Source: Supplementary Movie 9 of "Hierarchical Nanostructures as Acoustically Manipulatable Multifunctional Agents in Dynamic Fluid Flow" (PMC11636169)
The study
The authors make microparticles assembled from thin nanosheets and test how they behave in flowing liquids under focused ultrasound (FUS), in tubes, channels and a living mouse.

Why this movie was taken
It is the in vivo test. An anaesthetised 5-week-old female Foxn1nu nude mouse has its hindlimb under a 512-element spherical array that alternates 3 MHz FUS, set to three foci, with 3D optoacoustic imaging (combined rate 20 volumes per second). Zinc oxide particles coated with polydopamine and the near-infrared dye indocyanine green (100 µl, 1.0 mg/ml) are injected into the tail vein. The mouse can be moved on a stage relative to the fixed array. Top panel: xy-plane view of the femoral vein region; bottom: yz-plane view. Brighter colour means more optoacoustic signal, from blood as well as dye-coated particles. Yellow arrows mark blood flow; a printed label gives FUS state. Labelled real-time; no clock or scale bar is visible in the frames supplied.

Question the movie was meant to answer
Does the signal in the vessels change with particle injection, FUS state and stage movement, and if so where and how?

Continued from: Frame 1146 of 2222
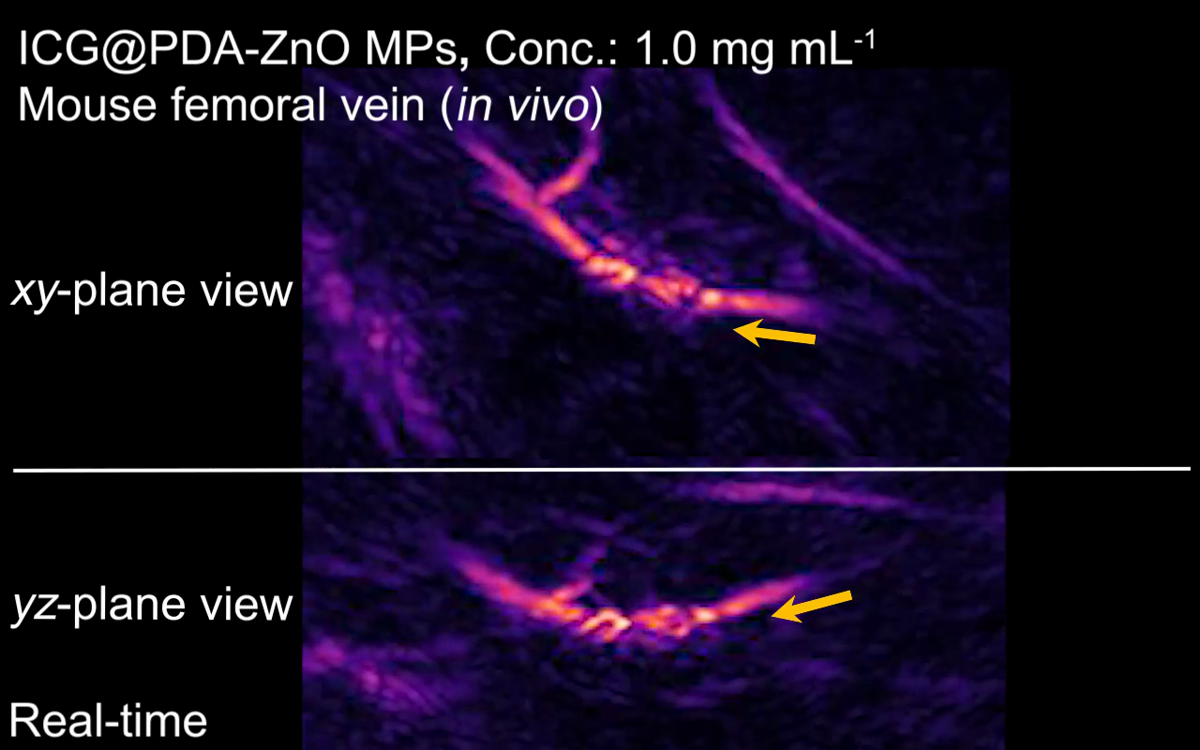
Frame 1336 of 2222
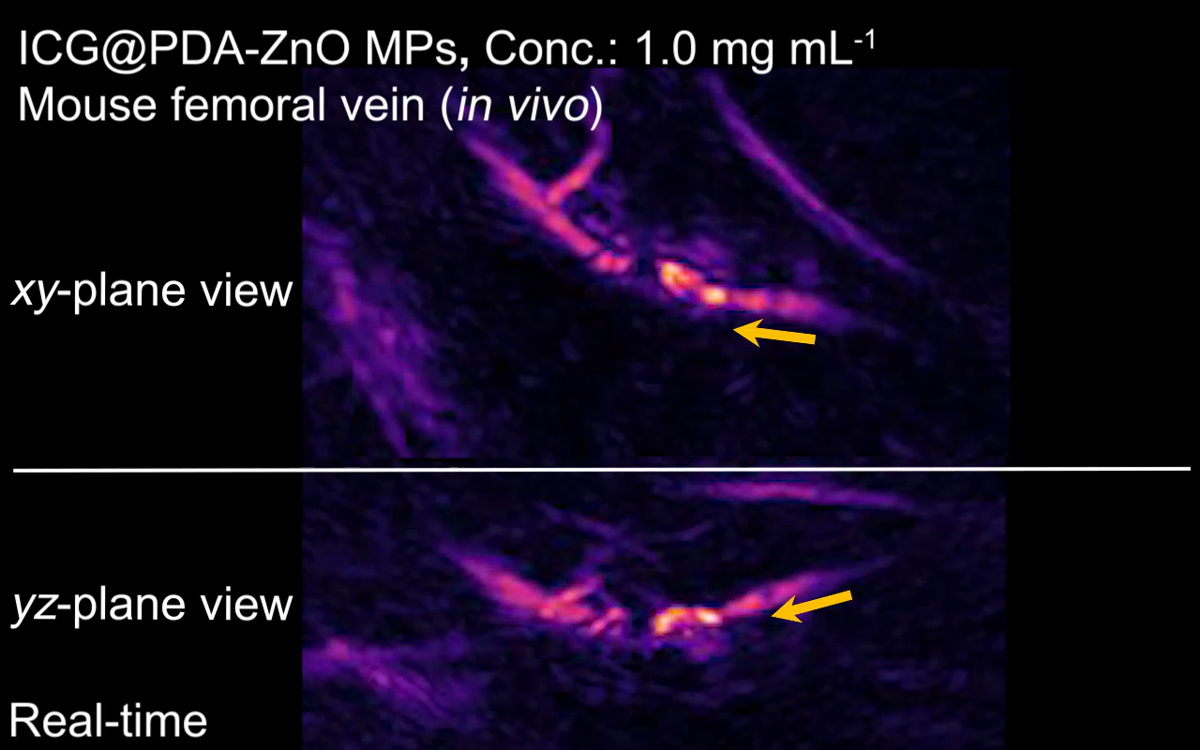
The vein's pattern has become lopsided as the limb starts to move past the foci. From midway through the interval the tributary, junction and second vessel all shift together, against the direction of venous flow, by roughly a fifth of the distance between sites 1 and 2, in both planes. Stage movement is therefore probably under way although no label says so. As they shift, the vein between the sites breaks briefly into ring-like signal, the spot at site 2 fades, and a gap opens. The clump just upstream of the gap brightens, nearly joining the spot at site 3, which moves only about half as far as the limb.

Particles concentrating toward the upstream foci could starve the downstream site, but no bright signal is seen crossing between them, and a changed alignment of vein and focus could do the same. Particle loss alone should not darken the gap, since haemoglobin should still fill it. In Movie S8 of the same paper, ultrasound without particles also left a dim gap at its focus. Ring-like signal appeared there after injection, where the authors point to trapped particles, so the rings do not exclude capture.

The downstream vein still gives signal, so a blockage is not shown. With FUS state unlabelled, neither release nor continued trapping is established.

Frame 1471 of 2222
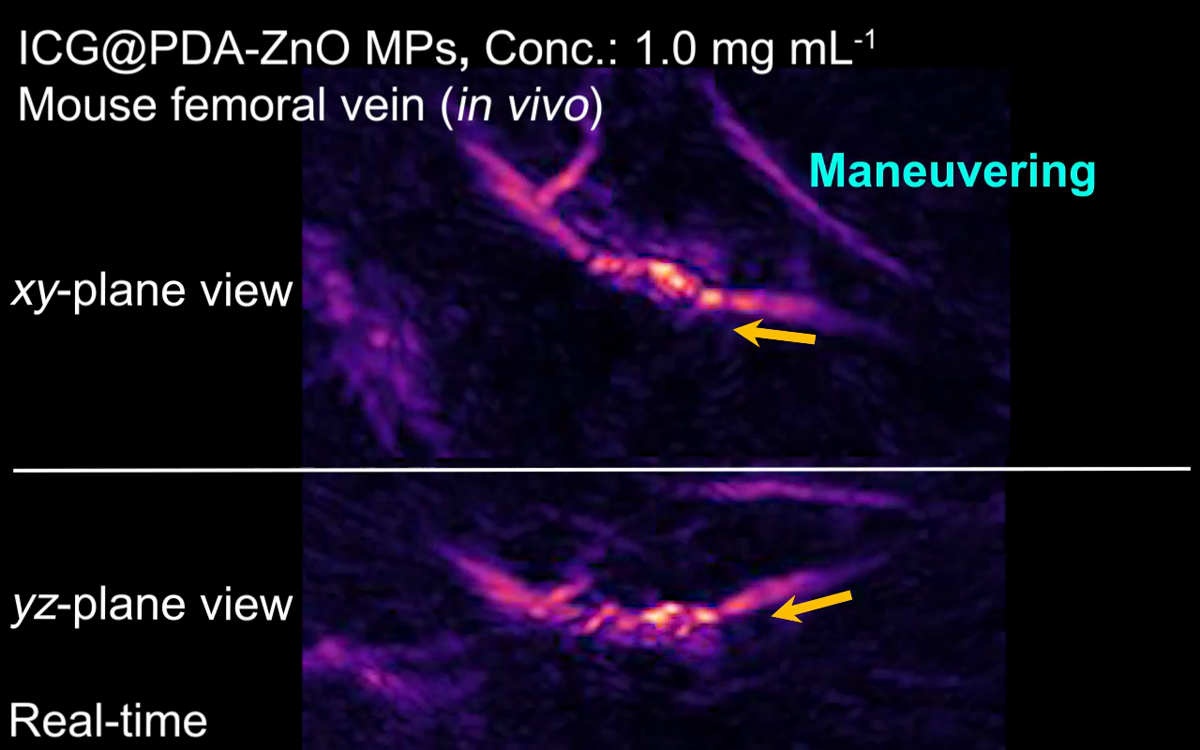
Absorber signal is probably spreading back through the femoral vein between the foci as the limb reverses its movement. The tributary, junction and second vessel reach their furthest upstream shift early in the interval, then return almost to where they began. Meanwhile the clump broadens downstream, and the gap narrows and then bridges before manoeuvring is marked, leaving a beaded but continuous vein in both planes. The reversal argues against a lasting clot or collapse of the vein. Particles shifting downstream from the clump could refill the gap, but so could realignment of the vein with the foci or fading interference, and no distinct spot is seen crossing.

The manoeuvring label appears only after this back-and-forth shift, so stage movement probably began earlier. The clump and the spot at site 3 move downstream by nearly the same small distance as the limb, so here they do not clearly stay with the foci. Material on the wall should travel with the vein, whereas acoustically held particles should stay with the foci; focal heating and interference would stay with them too. Washout after ultrasound stops would be the stronger test.

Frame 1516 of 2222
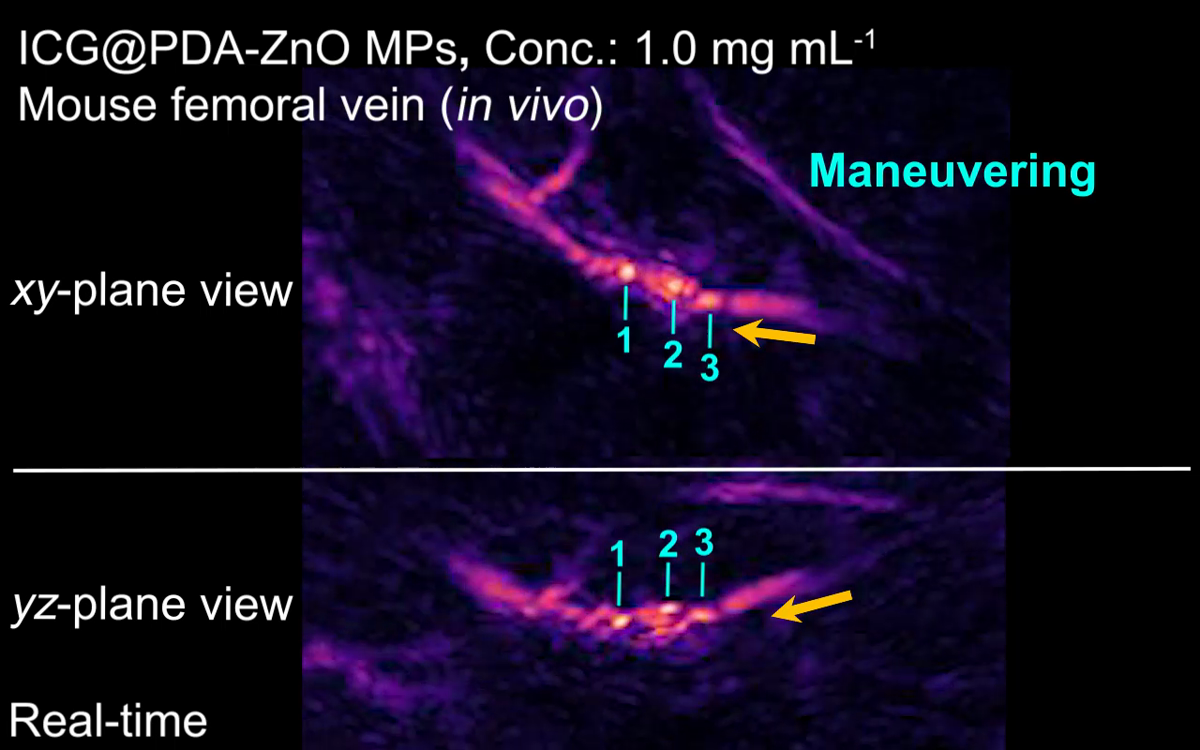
Absorber in the femoral vein probably regroups as the limb slides past the ultrasound field. The authors now mark three sites again, but not the same three: the new site 1 lies where site 2 was marked before, the new site 2 lies between it and site 3, and the old site 1 is no longer marked. A compact spot sharpens at the new site 1 out of the beaded stretch that had just refilled, and persists in both planes. The broad clump around the new site 2 meanwhile narrows and then weakens. Particles passing downstream from site 2 to site 1 would fit, but no spot is seen crossing, and a changed alignment of vein and focus could do the same.

The tributary, junction and second vessel shift slightly together in the downstream direction. The sharpened spot at site 1 and the spot at site 2 hold their places, which favours signal tied to the ultrasound field over particles stuck to the wall. The spot at site 3 shifts almost as far as the limb, so it is less clearly held. Heating or interference would also stay with the field. Downstream vein signal persists, so the vein does not appear blocked.

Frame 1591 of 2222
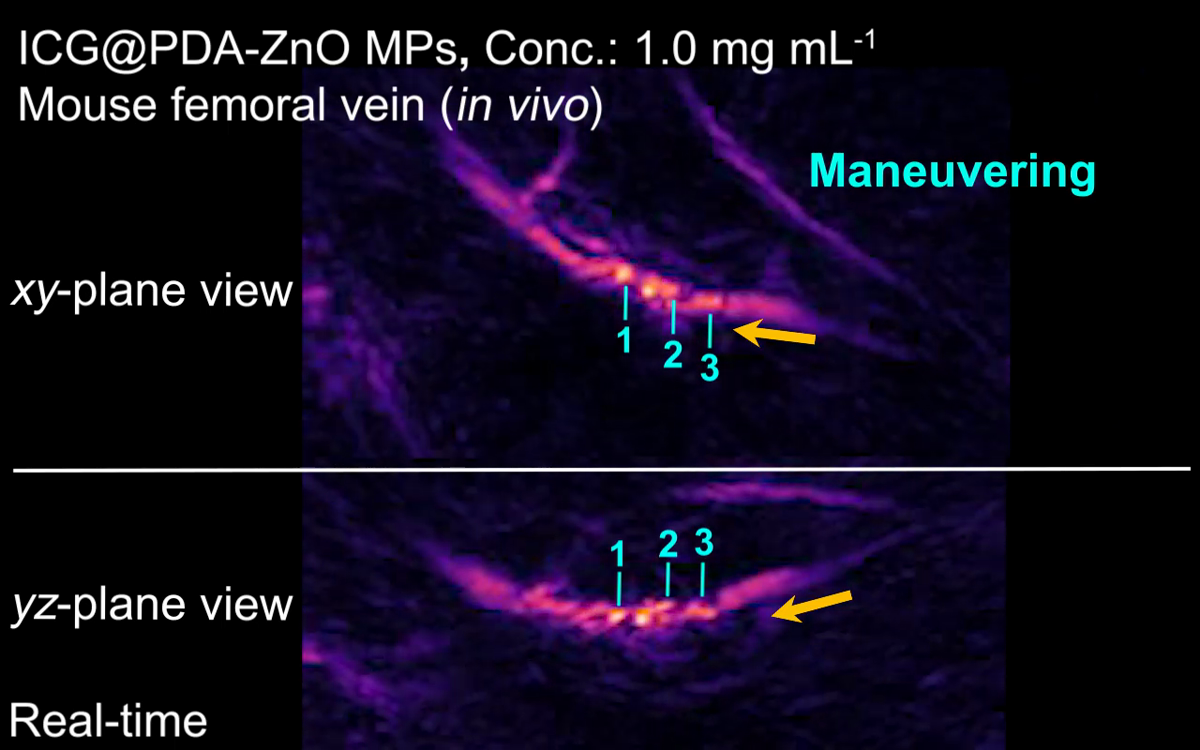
The femoral vein is now sliding past the ultrasound field, while some absorber probably stays held at focus 1. The junction, tributary and second vessel shift together in the downstream direction in two steps, early and late in the interval, as expected when the stage carries the limb. The compact spot at site 1 moves only about a quarter as far, in both planes. This strengthens the case against particles stuck to the wall there, although focal heating or interference would also stay with the field.

The other sites behave differently. The spot at site 2 keeps its place but weakens, and late in the interval a bright spot appears between sites 1 and 2. Particles slipping from focus 2 with the flow could produce this, but so could material carried along by the vein wall, since the limb shifts in roughly the same direction, or a changed interference pattern. The spot near site 3 fades and then reappears slightly further upstream, against both blood flow and limb movement, so it is probably a new grouping or a changed pattern rather than carried material. Hold appears uneven among foci. Signal continues through the vein on both sides, giving no evidence of blockage.

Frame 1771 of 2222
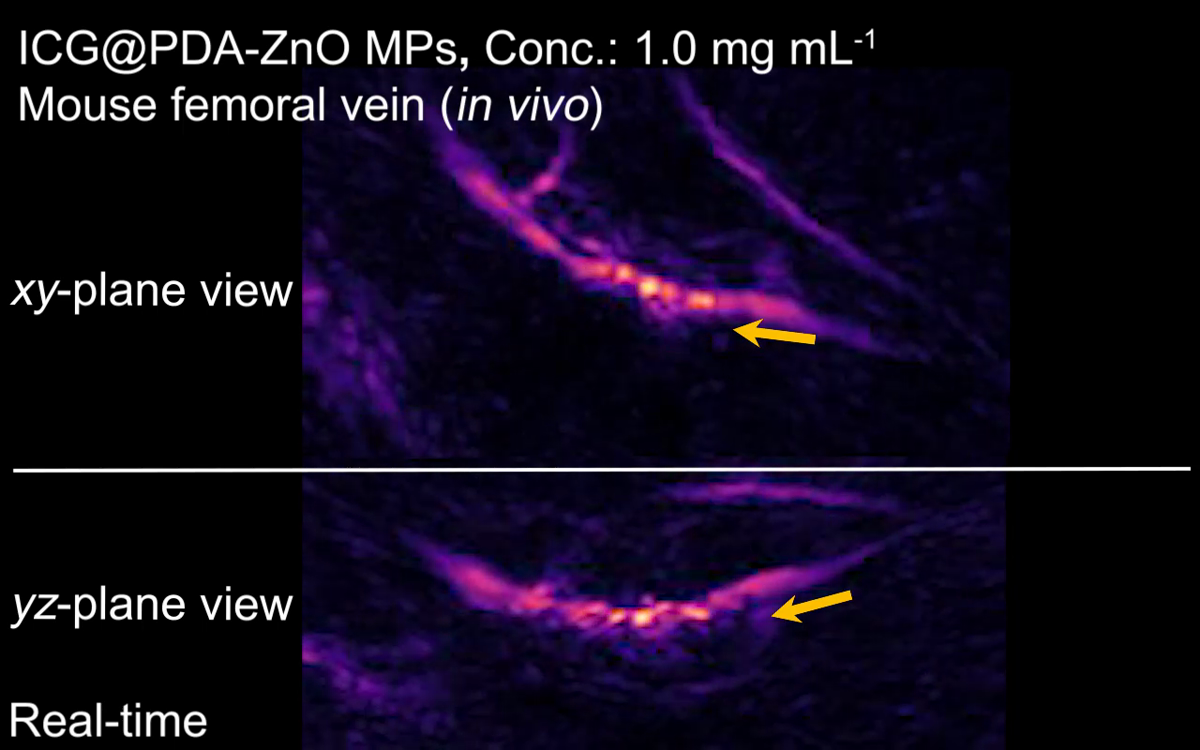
The femoral vein keeps a beaded signal after the limb comes nearly to rest. The junction, tributary and second vessel move a little at first and then stay still, and the manoeuvring label and site marks have gone. The beads form a fairly evenly spaced row that holds its position for much of the interval, with the brightest point between foci 1 and 2 and further beads downstream of focus 1. Particle groups held at the foci could explain part of it. An even row extending beyond the marked sites fits an ultrasound or reconstruction pattern better, although particles could also gather along such a pattern. The spot near focus 3 becomes compact again.

Late in the interval the beads start to slide downstream: the one near focus 3 moves first and furthest, and the one at focus 1 follows slightly, in both planes. The limb is still, so this is not stage movement. Ultrasound may already have weakened or stopped, since no off state is printed yet and labels may lag.

No bright signal has reached the junction, so wholesale release is not evident. Vein signal persists upstream and downstream, giving no sign of blockage.

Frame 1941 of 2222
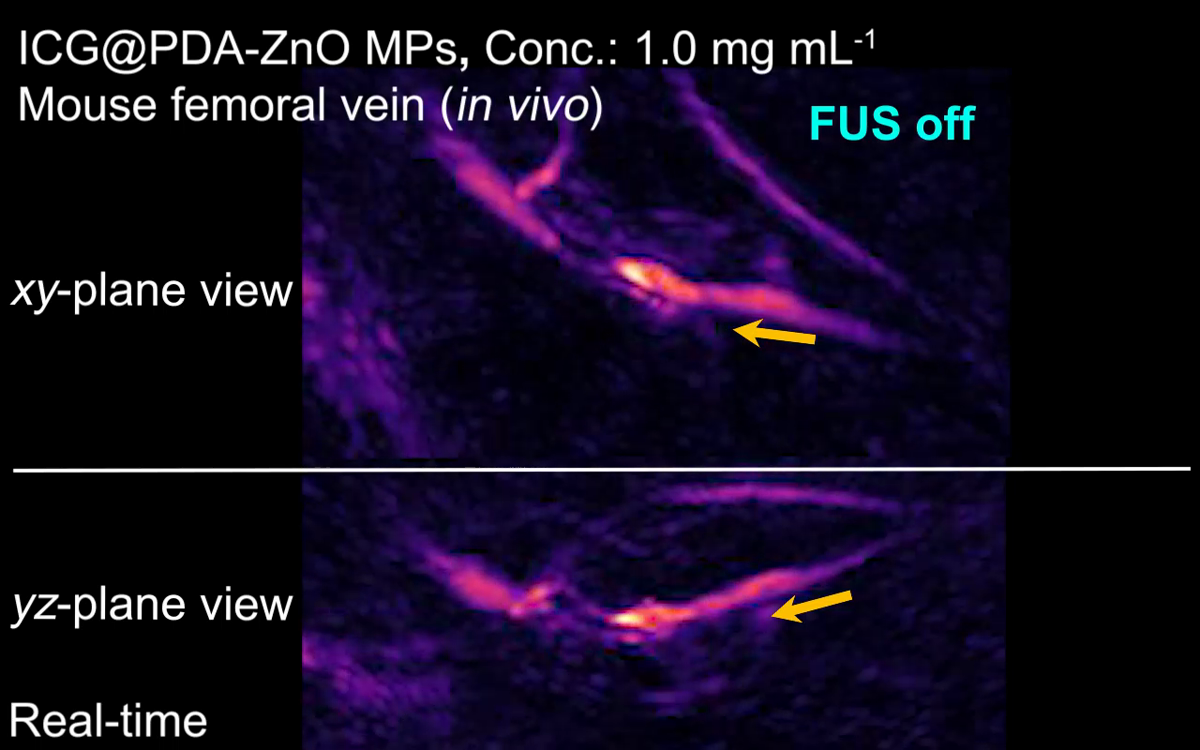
With ultrasound now marked off, the beads in the femoral vein slide downstream and disappear, as expected if particles are no longer held against venous drag. The bead from near focus 3 covers nearly half the distance to focus 1 and merges into the central clump. The bead at focus 1 and those beyond it drift toward the junction as they fade, and the clump itself creeps the same way. The limb is nearly still, so the movement belongs to the vein's contents or to the signal pattern. Both planes show it.

The drift takes many tens of frames, probably far slower than blood. Particles creeping or rolling along the wall could move so slowly; freely released ones should have vanished faster. A pattern relaxing as a warmed vein cools could also drift, and the features travel at different speeds. In Movie S8 of the same paper, a dim gap made by ultrasound without particles shows that the pattern need not be material.

Downstream of the clump the vein dims into a gap in both planes. It should still contain haemoglobin, so particle loss alone does not explain it, and its growth with ultrasound off makes active interference unlikely. Local narrowing or reconstruction beside the clump remains possible. Signal persists beyond the gap and in the tributary, so a blockage is not shown.

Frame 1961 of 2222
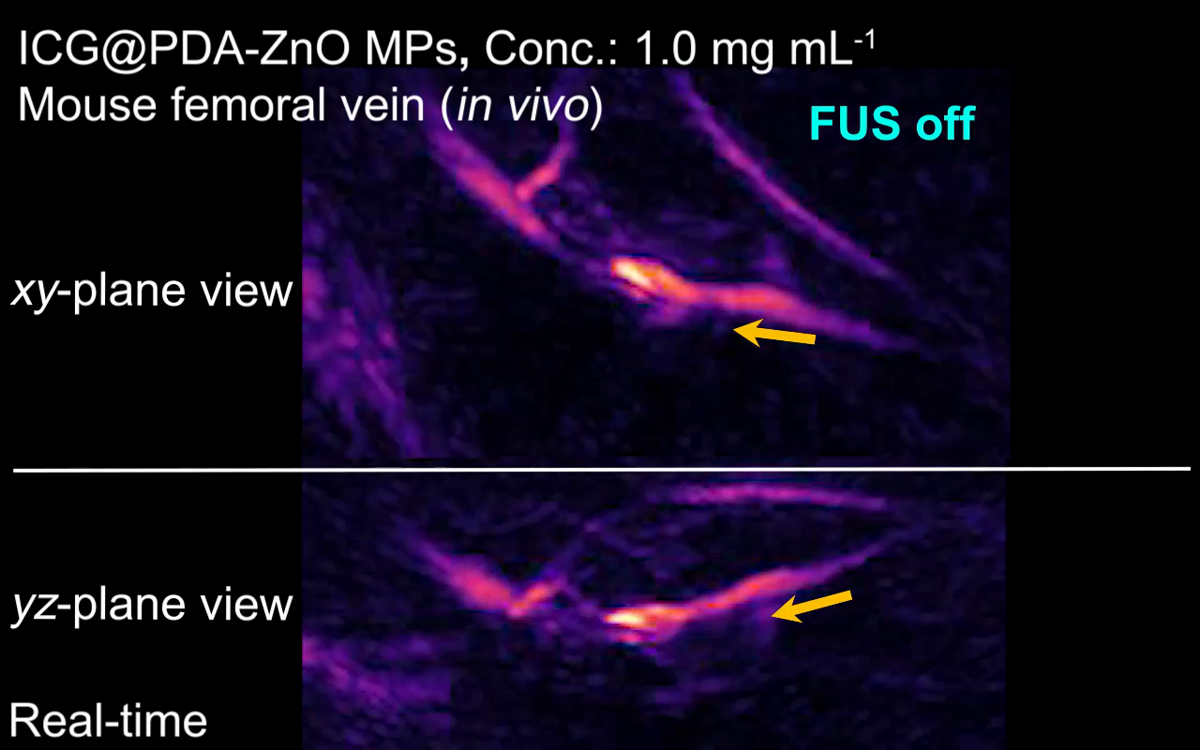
The clump near the former focus 2 continues to creep downstream while ultrasound is still marked off. Its leading edge and its brightest part both advance slightly toward the junction in both planes, further than the tributary, junction or second vessel shift, so limb motion does not explain all of it. The gap ahead neither refills nor clearly widens. The vein just upstream reads smooth, without the separate beads seen earlier, so no new particle groups are collecting there.

Radiation force cannot be holding this remnant if the label is accurate. Particles stuck to each other or rolling along the vein wall could move this slowly under venous drag. This stretch was also the brightest before injection, so blood in a well-detected segment may supply much of the signal, and a slow return toward that baseline would look similar. Signal in the tributary and beyond the junction is steady.

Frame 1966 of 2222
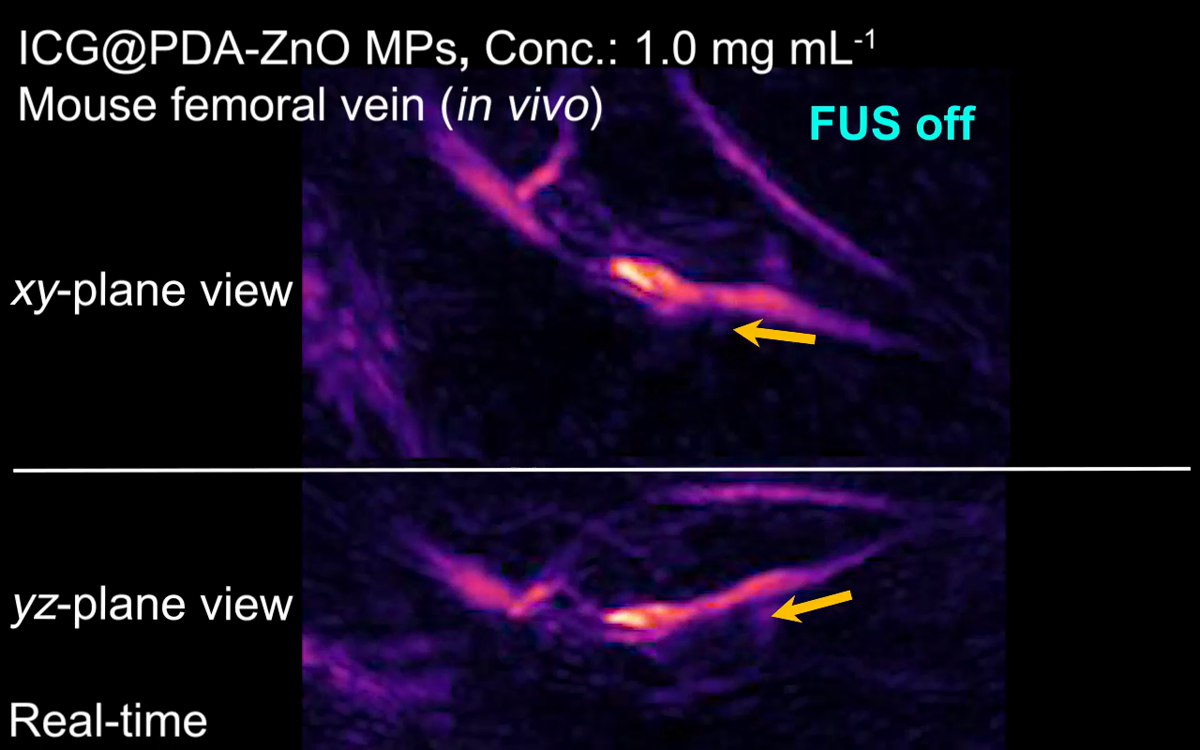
The femoral vein barely changed over these five frames with ultrasound marked off. The remnant clump near the former focus 2 keeps its brightness in both planes, its leading edge moves at most by the very small step expected from its slow creep, and the gap toward the junction neither refills nor widens.

At ordinary video rates this is only a fraction of a second, but blood in mouse limb veins typically moves millimetres or more per second, so a loose group of particles in midstream would probably have shifted noticeably. The clump is therefore unlikely to be particles drifting freely. Material creeping along the wall, or simply flowing blood in a well-detected segment, which looks almost stationary because it is constantly replaced, would fit; these frames cannot separate the two. The tributary, second vessel and vein beyond the gap stay steady, so neither limb movement nor a fresh wave of absorber is evident.

